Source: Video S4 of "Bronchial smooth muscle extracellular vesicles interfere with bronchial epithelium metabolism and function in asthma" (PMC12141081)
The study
The authors purify EVs from cultured bronchial smooth muscle cells of severe asthmatic and non-asthmatic patients, add them to primary human bronchial epithelium from non-asthmatic donors, and test epithelial metabolism, ciliary function and rhinovirus infection.

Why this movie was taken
It is the untreated condition of the ciliary efficiency assay, done at 6 h. Mucus was rinsed off and red fluorescent latex beads were placed on the apical surface. Bead signal is shown in grey; beads were tracked with TrackMate (ImageJ). Magenta circles are presumably detected spots and coloured lines their tracks; lines are already drawn in the first frame, and the grey image looks the same in the first and last frames. Single panel. Frame interval and scale not given.

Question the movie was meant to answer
How do beads move over the epithelial surface, in speed and in straightness of path?

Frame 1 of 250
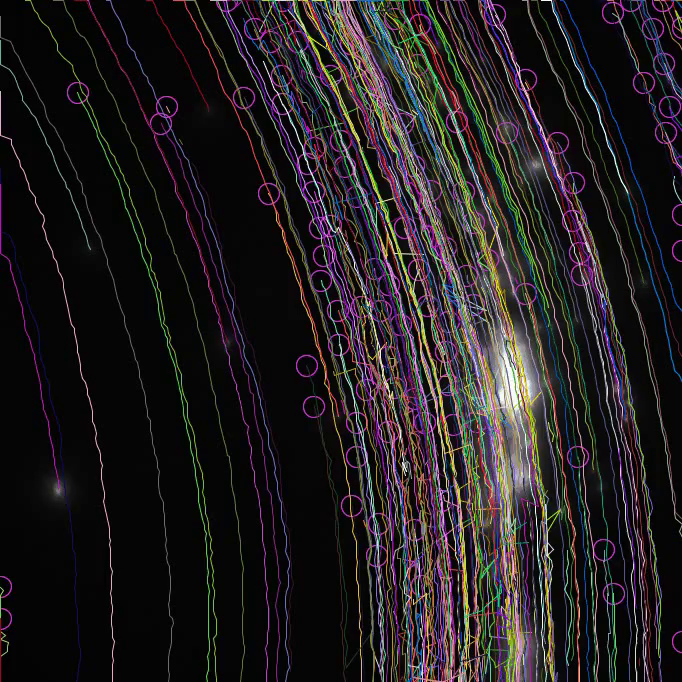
The system is a reconstituted human bronchial epithelium, whose multiciliated cells each carry hundreds of motile cilia on their apical surface, among mucus-secreting goblet cells and over basal progenitors. Dynein motors, fuelled by ATP, bend each cilium through a fast power stroke and a slower recovery stroke. When neighbouring cells share a beat direction through planar polarity, and their cilia beat in metachronal waves, they drive the overlying fluid one way, which in the airway clears mucus and trapped particles. Here mucus has been rinsed off, so the latex beads report mainly fluid transport by cilia, in epithelium that has received no smooth muscle EVs.

The cilia appear to be working as a coordinated field: bead paths run side by side across the whole view, bending together in one shallow arc with no swirls or reversals. Such shared curvature suggests that beat direction turns gradually across many cells, or that a larger circulation in the culture bends the flow. Most beads are concentrated in one central stream, probably reflecting where they were delivered or gathered. Sharp sideways kinks there are more likely tracking mix-ups between crowded beads than turbulent flow. Because the tracks are already drawn, this frame shows path shape but neither speed nor direction of travel.

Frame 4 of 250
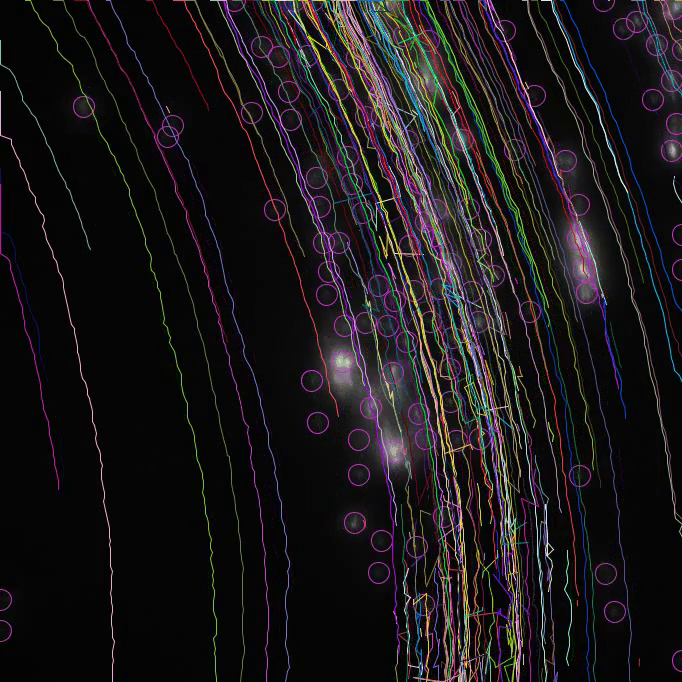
The ciliated surface is carrying the beads steadily along the arc, which now gives the direction of travel the first note lacked: beads enter where the paths slant and leave where they run nearly parallel. In three frames, tracked beads advance about three-quarters of a circle diameter on the inner side of the bend and about nine-tenths on the outer side, with no pause, reversal or sideways drift. Bright bead clumps in the stream keep about the same pace as single beads nearby, as expected if fluid carries both. Individual cilia beat back and forth, so this smooth advance probably averages the strokes of many cilia.

The somewhat slower travel on the inner side favours a broad circulation, though locally weaker beating could also explain it.

The large bright clump in the first frame did not move away: that grey image does not match the tracked positions and probably belongs to another time. The thinning of drawn tracks likewise does not mean flow stopped.

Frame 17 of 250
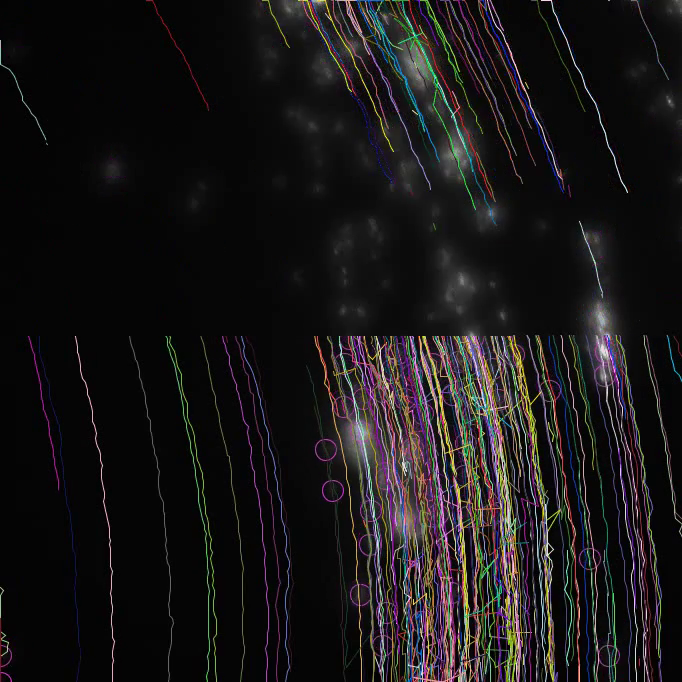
The ciliated epithelium keeps driving fluid along the same arc at an apparently constant pace: beads and clumps advance by similar steps through the interval, none stalling or turning back. The two clumps on the inner margin of the main stream keep almost the same spacing and orientation as they travel, so the flow between them is orderly, with little mixing. That is what to expect from many ciliated cells pushing a thin, viscous layer together, with individual strokes averaged out.

Beads toward the outer side of the bend travel roughly a fifth farther than those near the inner margin of the main stream, and sparse beads farther inside also lag. This strengthens the case for a broad circulation centred outside the view, as described in other airway cultures, though uneven beating remains possible.

Tracks vanish over the upstream half only because the overlay is incomplete; the beads beneath have kept advancing. They appear as scattered singles and small clusters, some perhaps held together by residual mucus.

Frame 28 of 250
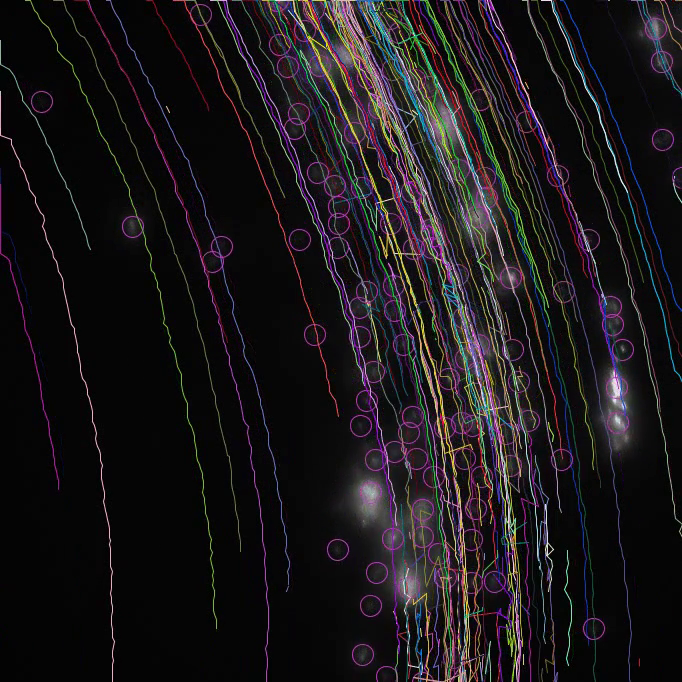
The cilia keep transporting fluid along the same arc at an almost unchanged pace, with no sign of stopping or reorganising. Single beads and clumps advance smoothly, following the curves drawn by other tracks. Beads on different parts of the epithelium thus get nearly the same directional push, which suggests a stable pattern of beat direction across many ciliated cells.

The outer-side clump and the beads just upstream of it travel about a fifth farther than sparse beads deep inside the bend, with intermediate steps between. This gradual shallow change favours a broad circulation over a local patch of weak cilia, with its centre probably well outside the view, since even the innermost beads keep moving briskly.

The three beads trailing the outer clump keep their order and spacing, so local shear and mixing are small. They may share a mucus strand, but similarly paced neighbours make shared flow sufficient. Without a time or length scale, this steadiness cannot be converted into speed or beat frequency.

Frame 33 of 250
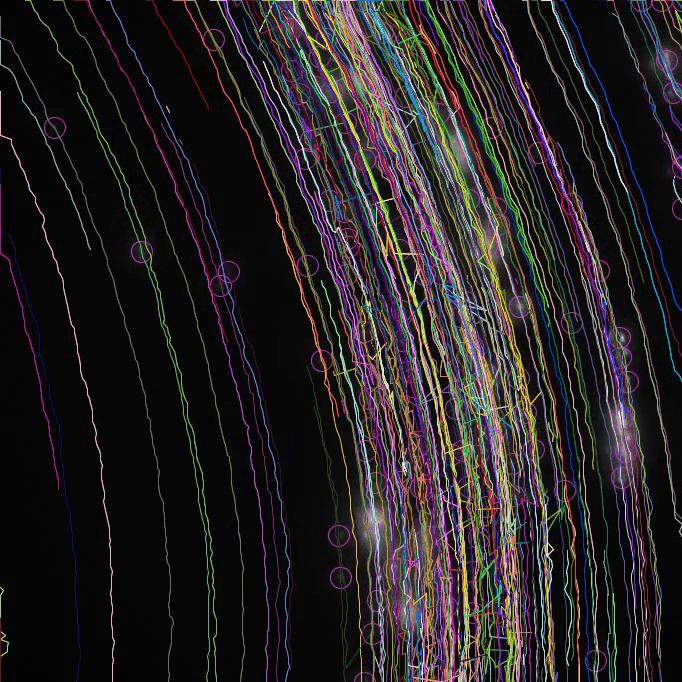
The cilia keep driving the fluid along the same arc at an unchanged pace, and what this interval adds is evidence on straightness. The bulk of new tracks appears in a single step while the beads beneath advance evenly, so this is an overlay refresh, not a surge of flow or a new wave of particles.

Several of these tracks extend well ahead of the circled beads they pass through, so they probably show whole journeys. Sparse beads on the inner side of the bend have long, smooth paths with only slight wobble, which may be localisation error or the pulsing of individual strokes. Paths of different beads nest beside one another almost without crossing. Neighbouring cells therefore probably hold a common beat direction throughout the recorded transits.

Outer beads again travel about a fifth farther than inner ones, and the trio behind the outer clump keeps its order, so the shallow speed gradient persists.

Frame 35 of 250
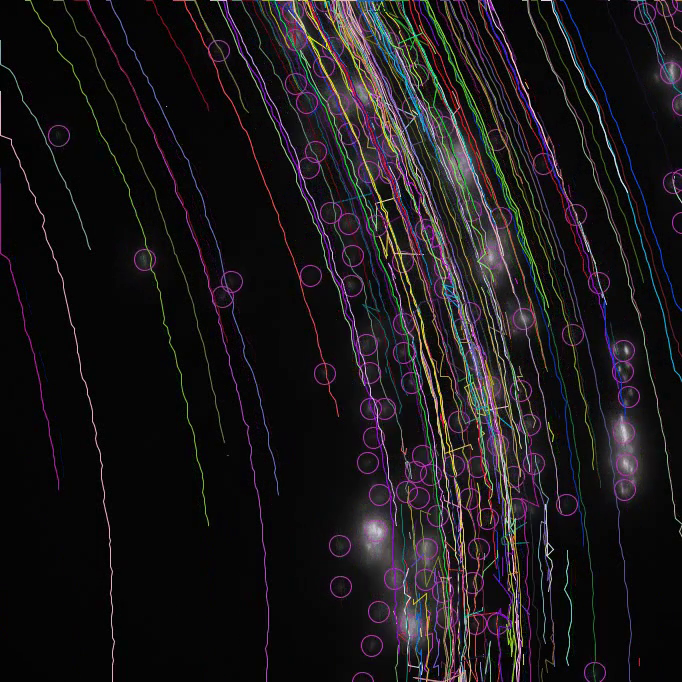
The cilia continue to move the fluid along the same arc without a change of pace. Fewer tracks are drawn now, again because the overlay changed and not because beads left: beads that have lost their lines, such as the innermost one, still advance by their usual step.

With the overlay thinner, the inner, downstream side of the main stream shows many faint single beads between bright clumps. They sit on separate neighbouring paths, so the ciliated cells below appear to be carrying mostly individual particles, not a continuous mucus raft.

The outer clump, treated as one body in earlier notes, resolves into at least three foci. With the trailing trio they form a file along the flow that keeps its order. A residual mucus thread drawn out by ciliary transport could hold them together, but beads sharing one streamline would look the same. Outer beads still outpace the innermost ones, consistent with the shallow gradient.

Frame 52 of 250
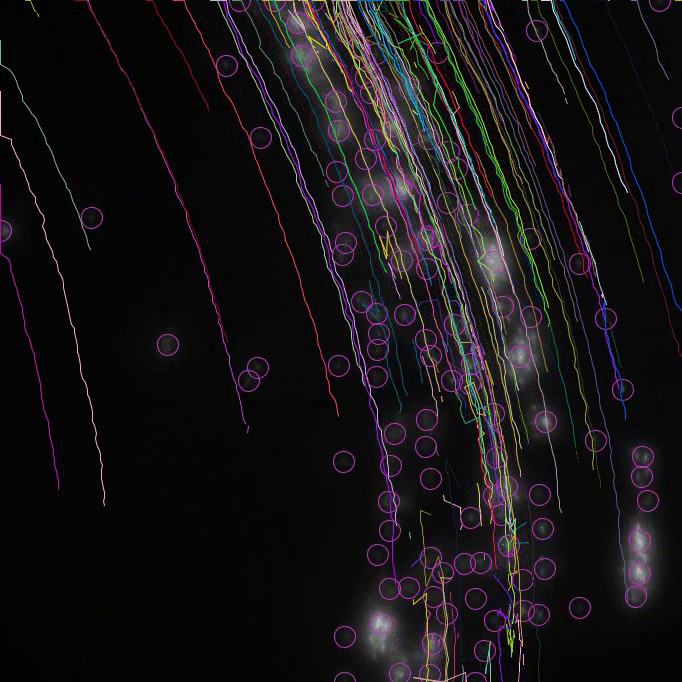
The cilia keep a steady pace: single beads and clumps move by nearly equal steps throughout the interval, with no stall or surge, and fresh clumps enter upstream, so the fluid delivers new particles continuously.

The longer travel sharpens the speed pattern. Beads on the outer side still go about a fifth farther than the innermost ones, but sparse beads well inside the bend all travel almost equally, and most of the rise falls across the main stream. This does not count strongly against a wheel-like circulation. The innermost of these sparse beads is also the farthest upstream, so a slight slowing of the fluid along its course could hide the slowing expected toward the centre. Beads at matching stages of the arc are needed to separate the two, and uneven ciliary drive or fluid depth remains possible.

The outer file of beads keeps its order and nearly all its spacing, while its leading end turns inward along the arc. Shared streamlines explain this well, though a flexible mucus thread would follow the same bend. The close pair inside the bend also stays together, consistent with little local shear.

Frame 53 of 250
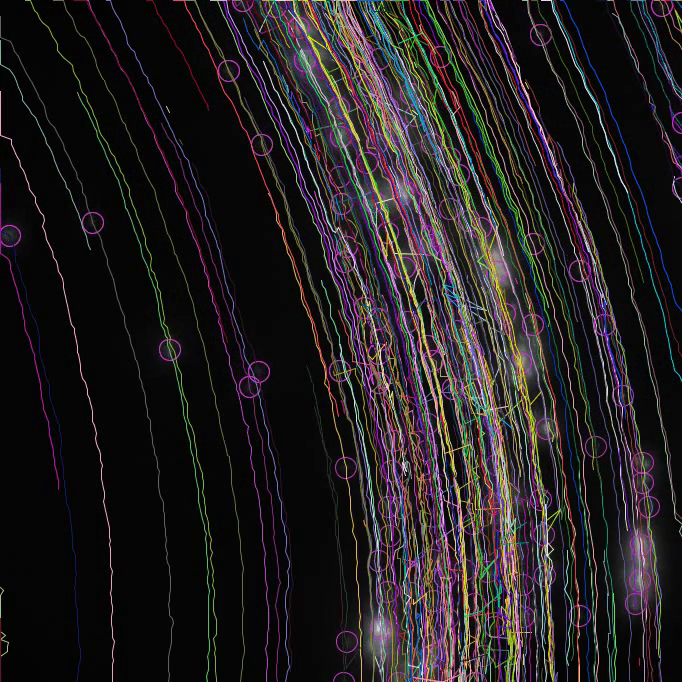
The cilia keep the fluid moving at the same pace: beads advance by their usual small step, slightly longer on the outer side, while the sudden mass of tracks is another overlay refresh and not a surge of flow.

The fuller tracks test the flow pattern along the whole arc. Sparse inner beads, including the close pair, have paths that run smoothly to the downstream edge and stay side by side. The nearly bead-free band between them and the main stream also persists along the arc, so the fluid carries beads forward with little sideways mixing. If these tracks span much of the recording, as seems likely, the underlying ciliated cells hold a stable pattern of beat direction.

Abrupt sideways jogs occur mainly in the crowded stream, among smooth neighbouring paths. This supports bead mix-ups over disordered beating, so straightness measured there would probably underestimate true ciliary transport.

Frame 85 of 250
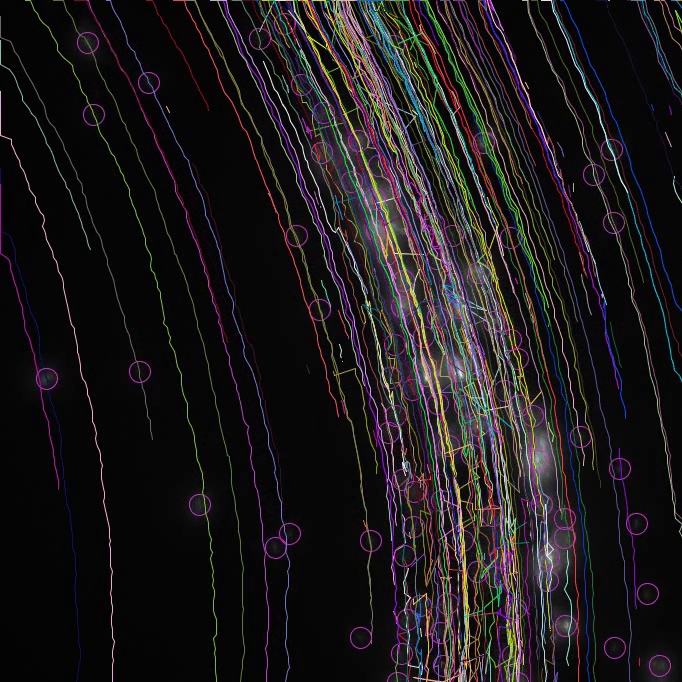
The cilia keep moving the fluid along the arc at a steady pace, and this longer interval extends the speed pattern. Travel rises progressively outward: the innermost bead, now clear of the edge of the view, goes about a quarter less far than the outermost trackable beads, the sparse inner beads and close pair are intermediate, and clumps in the main stream come just below the outermost. The near-equal travel of the sparse beads at frame 52 therefore does not extend to the innermost path.

The gradient is also about as steep as the curvature of the paths predicts if the fluid turns almost like a wheel around a centre far outside the view on the inner side. One broad circulation, probably driven by many ciliated cells whose beat directions turn around the culture, can thus explain both without a local weakness in beating.

The two outer-margin clumps and the bead ahead nearly keep their spacing, and the outer file leaves downstream while new beads enter upstream. Delivery continues, with little shear or mixing.

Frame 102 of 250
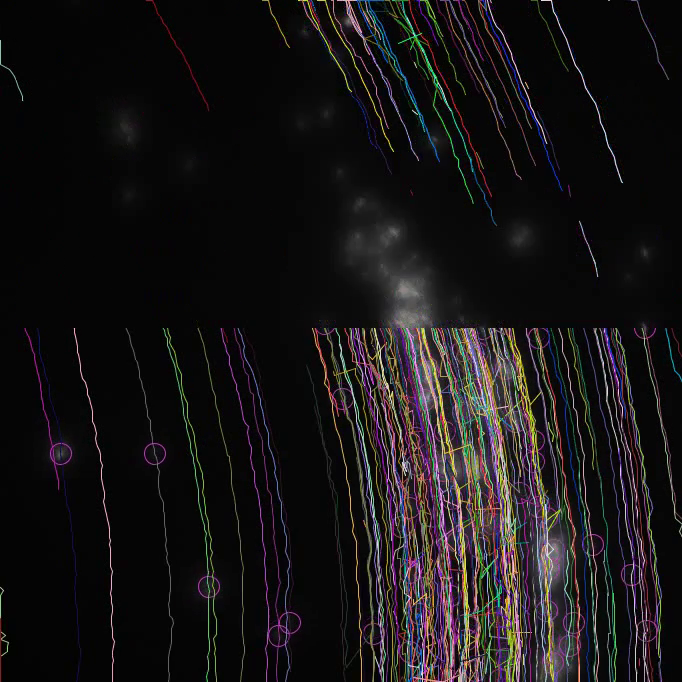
The cilia hold their steady pace, and beads at different points along the arc now show that the drive is nearly, but not quite, even along the flow. Three sparse beads that entered upstream on the inner side keep their triangular arrangement. They travel about 2–6% farther than the beads downstream on matching paths, including the close pair, so on the inner side the fluid slows slightly along its course. A sparse bead followed since the start agrees, its steps now being shorter than they were upstream.

Across the flow the difference is much larger: the innermost bead still goes almost 30% less far than the fastest outer beads, with the trio, the pair and the outer clump in between. Speed that changes mainly across the paths further supports a broad, wheel-like circulation driven by many ciliated cells, over a local weak patch.

Where the overlay has dropped out upstream, beads still advance, and the main stream there resolves into separate foci within a diffuse haze. These are probably many beads and small clusters, though residual mucus could link some.

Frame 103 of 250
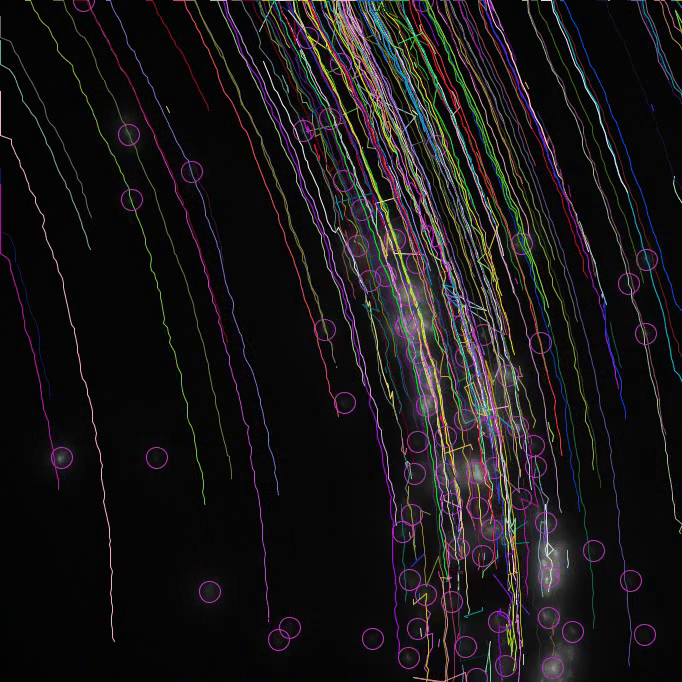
The cilia keep transporting fluid at the same pace: beads in both sparse and crowded regions advance by their usual single-frame step. The mass of tracks that reappears upstream is another overlay refresh, so the missing lines in the last frame say nothing about ciliary activity.

The restored tracks add a check on how the fluid flows. On the inner side, where the upstream trio is now circled, neighbouring sparse paths spread apart by roughly a tenth through the bend. The beads there also slow slightly along the flow, and widening lanes with slower fluid are what a sheet of roughly constant depth requires. The cilia therefore appear to push such a sheet around the culture, with little fluid welling up or sinking within the view. It also fits the broad circulation inferred earlier.

The zigzags cluster in the bright, crowded stream, while nearby isolated paths have only a small wobble. Bead mix-ups therefore remain a better explanation than disordered beating.

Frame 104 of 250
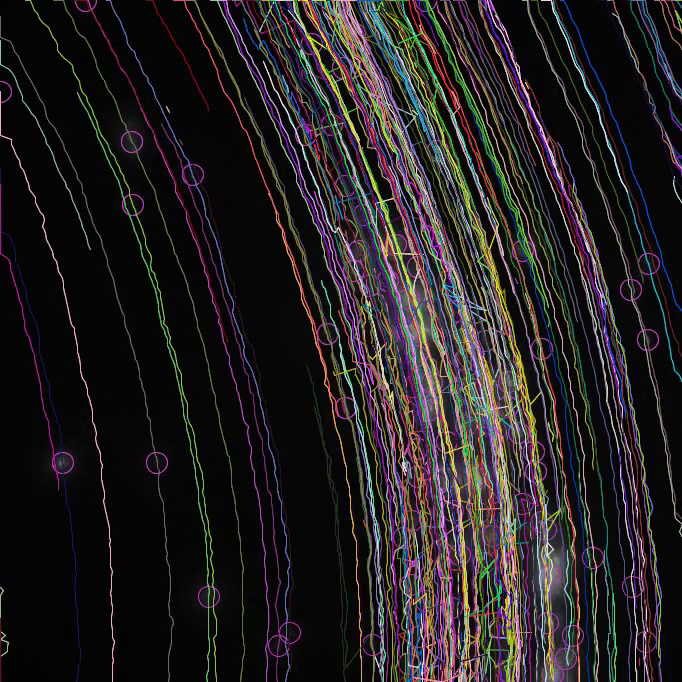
The cilia keep the fluid moving at the same pace: beads advance by about their usual single-frame step, and another enters at the upstream inner margin. The sudden filling of the downstream half is an overlay refresh, not a surge of beads.

The restored tracks give a further geometric test of the circulation. From the innermost beads to those outside the main stream, paths that slant differently upstream all straighten to nearly the same direction at the downstream edge. Concentric flow predicts this if its centre lies inside the bend, roughly level with that edge. It supports one broad rotation driven by many ciliated cells over a local deflection, although no centre is visible.

In the outer clump, one detection shifts sideways and slightly upstream while the surrounding glow and neighbouring beads continue forward. The detection probably switched foci, an example of how crowding can make transport look less straight than it is.

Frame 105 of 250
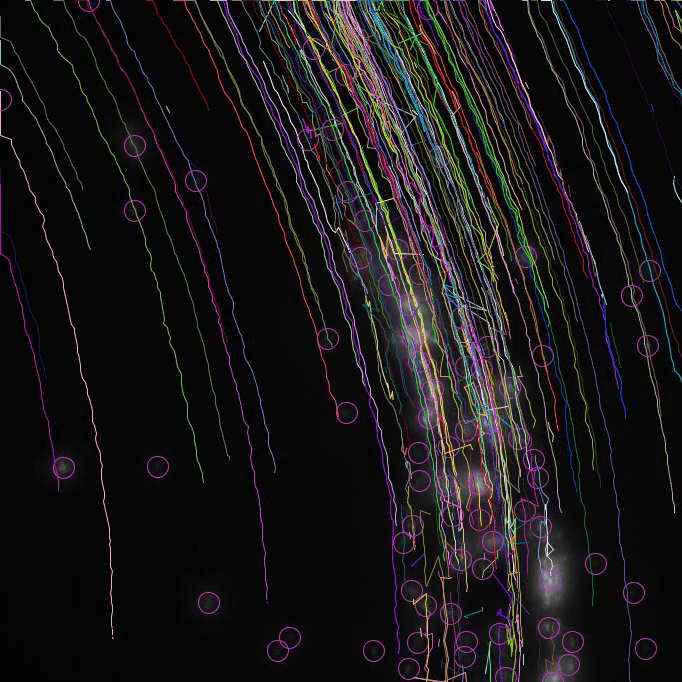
The cilia keep moving the fluid at the same pace: the sparse inner beads, the close pair and the beads outside the main stream all advance by their usual single-frame step. Most downstream tracks vanish while the circled beads remain, so this is another overlay change and not a loss of ciliary transport.

The thinner overlay shows the downstream part of the main stream as many faint, separate beads around a few bright clumps, with a bead-poor gap between. The fluid therefore carries a patchy load rather than one continuous mucus raft, although residual mucus may still bind individual clumps. Short hooked track fragments remain exposed there, some lying across the flow in the gap. They are probably broken links between crowded beads, since neighbouring isolated beads show no matching sideways motion. The outer clump's glow and its central detection again travel downstream together.

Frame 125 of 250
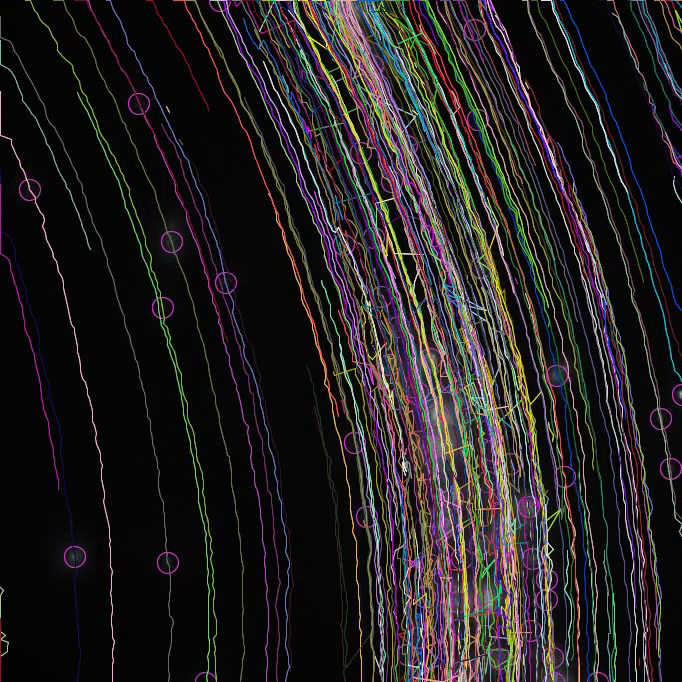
The ciliated epithelium is turning the fluid almost as a rigid sheet, and the upstream trio of beads now shows that rotation directly. The three beads keep the lengths of their triangle to within a few percent, while the triangle itself rotates by about 5–8°, in the same sense as the paths bend and by about as much. Flow that merely curved, with strong shear between lanes, would have distorted it. Since the trio lies on the sparse inner side, far from the crowded stream, a shared mucus strand is a less likely explanation than wheel-like circulation, probably driven by many cells with gradually turning beat directions.

Pace stays constant through the interval: the innermost bead covers equal distances in equal times, and still goes about 30% less far than the fastest outer beads. The outer clump has been carried out downstream, with the main-stream clumps following. The newly dense tracks are an overlay change, not stronger ciliary drive.

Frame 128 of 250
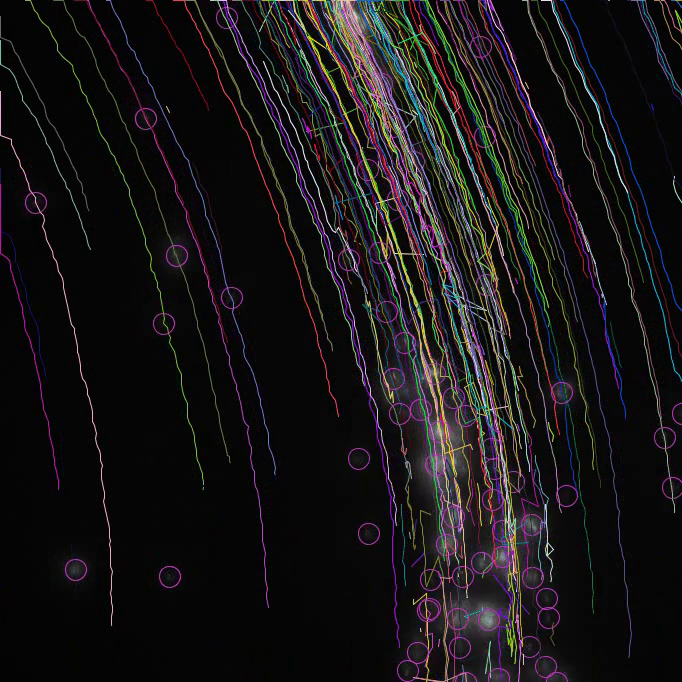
The cilia keep driving the fluid at the same pace, and the load of beads does not seem to slow them. Two single beads on the inner margin of the main stream move slightly farther than most sparse inner beads and a little less than those outside the stream. A bright clump within the stream advances about as far as the isolated beads just outside it. Speed thus rises smoothly across the stream, from the innermost bead to outer beads that go about two-fifths farther, with no dip where beads are dense. That is what broad rotation predicts. It argues against the clumps being a heavy or tethered mucus mass that resists transport, although small amounts of mucus could still bind some.

The downstream tracks vanish while circled beads advance, another overlay change. They uncover many separate beads and clumps, again a patchy load. Three frames are too few to detect subtle changes in ciliary drive.

